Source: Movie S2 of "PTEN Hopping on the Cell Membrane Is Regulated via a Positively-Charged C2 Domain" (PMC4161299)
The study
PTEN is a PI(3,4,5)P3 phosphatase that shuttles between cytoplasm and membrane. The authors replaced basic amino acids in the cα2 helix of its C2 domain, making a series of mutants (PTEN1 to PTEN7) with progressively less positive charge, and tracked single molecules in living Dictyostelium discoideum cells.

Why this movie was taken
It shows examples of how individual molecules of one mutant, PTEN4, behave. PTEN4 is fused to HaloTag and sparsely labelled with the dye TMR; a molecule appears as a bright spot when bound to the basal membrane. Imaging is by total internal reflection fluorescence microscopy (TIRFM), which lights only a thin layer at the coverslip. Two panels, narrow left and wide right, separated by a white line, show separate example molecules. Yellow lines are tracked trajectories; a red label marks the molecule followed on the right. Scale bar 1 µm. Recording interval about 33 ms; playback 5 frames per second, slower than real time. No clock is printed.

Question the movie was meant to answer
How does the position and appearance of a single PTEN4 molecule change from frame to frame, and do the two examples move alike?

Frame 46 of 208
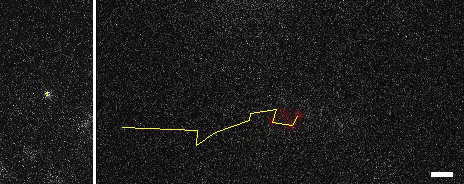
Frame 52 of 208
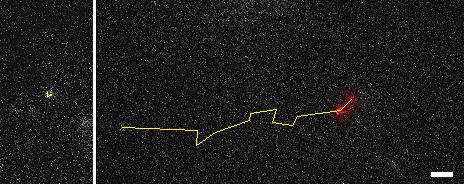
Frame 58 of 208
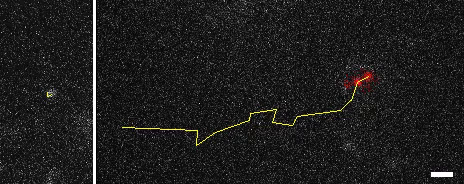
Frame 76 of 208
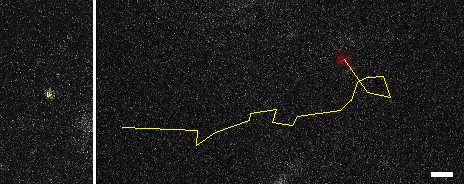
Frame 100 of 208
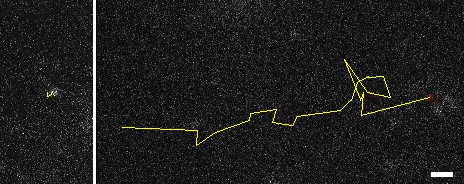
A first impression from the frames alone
In several split exposures one half of the light sits at the molecule's previous position: stay, then jump. Frames show: TMR is divided between two or more places within single exposures (e.g. 22, 42, 58, 107, 118, 166, 172). In frames 42 (within about 0.3 µm), 107 and 166, and faintly in 95, one of those places matches the position in the preceding recording and the other is the new one. In 166 each part is dimmer than the single spot before. Inference: one molecule rested for part of the 33 ms, then moved so quickly that little light was left between the stops. This is more specific than general blur, because uniform fast diffusion should smear the light and should not return it to the old address. It suggests alternating docked pauses of order 10 ms and rapid relocations, as a weakened cα2 contact could give. A second copy arriving while the first flickers would look alike.

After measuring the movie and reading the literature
PTEN hops mid-exposure: already shown in paper
In 4 of 10 split camera exposures of one weakened PTEN molecule, part of the light lies at its last position and part elsewhere, which fits the within-frame "hop" that the source paper itself shows and counts.

Counts against the finding come first. One author-chosen PTEN4 track was available. Of 10 split exposures, 6 do not return within 0.1 µm of the previous position, and only recording 18 combines a strict return with a deep gap; its old-address part is brighter than the preceding spot, not dimmer. Raw intensities, shorter exposures and other tracks could not be tested, and Movie S1 gave no support.

What is seen is nonetheless real. The file holds 35 recordings. In 4 of 10 split exposures (recordings 8, 16, 18, 28; files 46, 95, 107, 166) part of the light lies within 0.1 µm of the last position; recording 7 (file 42) is 0.35 µm away. Signal there is in the top 1% of the frame, while the same measure is near zero where the molecule had clearly left. In recording 28 both parts are dimmer than the previous spot and sum to 1.31 times it.

The reader argued that return to the old address rules out smooth diffusion. It does not, because continuous motion begins where the previous exposure ended; simulated diffusion shows a lobe there in 5-43% of its split images. Better evidence is the dark gap in recordings 4, 7, 18 and 29, with the middle at 10-38% of the weaker end beside the drawn lines. Very fast diffusion can also make gaps, in up to 40% of images, but gaps between lobes as bright as these in at most 3.9%. Stray molecules should supply about 2 companions in 28 recordings. Within-frame hopping is therefore favoured at about 80% for these four exposures, with a second molecule or fast diffusion possible. Recording 28 itself cannot exclude a streak. A single molecule, its pause and its jump are inferred; pause length and the helix's role are untested.

The source paper already reports this. Fig 3C,D shows hopping within one frame, with dim spots at old and new positions, and the text says so. Fig 5B,C, S4 and S5 quantify rebinding, with PTEN4 above wild type in the first 33 ms. Movie S2 is cited as successive hopping, and Fig 7 proposes a hopping state. A later study of C2 domains on bilayers describes reduced intensity at both old and new locations in one frame.

Nothing new is established. The remaining idea, timing sub-frame pauses from light fractions, needs raw data and many tracks.

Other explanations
(1) Second labelled molecule arriving as the first flickers, leaves or bleaches: about 10%. For: untracked spots in the panel; high summed intensity in some splits (rec 4 1.9 times, rec 18 5.3 times the spot before). Against: about 2 companions expected in 28 recordings against 10 splits; rec 7 and 28 sums only 1.25-1.31 times.

(2) Uniform fast diffusion with noise: about 9% for the deep-gap set, but a fair alternative for rec 9, 10, 20 and 28 and the likeliest for cloud-like rec 8, 11, 12, 21, 22. For: deep gaps in up to 40% of images at D=20. Against: bright, narrow lobes with deep gaps in at most 3.9%.

(3) Display or encoding artefact: about 1%. Against: identical repeats with sharp changes, no ghosting of the static untracked spot at x=156.

(4) Several molecules stitched by the authors' 2 µm linking rule over 0.9 s. Not excluded. For: the fitted PTEN4 hopping-lifetime rate is 23.5 per s (Table 5), so long unbroken hop runs are rare, although this example was selected and contains rests.

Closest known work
PMC4161299 (source, opened): same movie, phenomenon and explanation; lacks only a sub-frame dwell and the count given here.

PMC4671060 (Superdiffusive motion of membrane-targeting C2 domains; passages opened): a jumping molecule "can sometimes be observed at reduced intensity in both the old and new locations within the same imaging frame" (its Fig 2b, figure not viewed). Same signature; differs in purified C2A on supported bilayers at 20 frames/s. It cites Knight and Falke for PH-domain rebinding (not opened).

PMC7048775 and PMC3542079 (PTEN binding states; search abstracts only): related, not opened; the text shown does not mention split exposures.

Left as new: nothing established; only the 4-of-10 count for one track.

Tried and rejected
"Old address excludes uniform diffusion": rejected, continuous motion predicts it too. "Gap excludes uniform diffusion": narrowed after simulating D up to 20; only gap plus bright lobes is rare. One-dye against two-dye sums: inconclusive, ratios 0.76 to 5.3. Drawn-line bias of the gap: remeasured beside the lines, similar values. Movie S1 comparison: no support. One view_frames call on Movie S1 failed before it was opened.

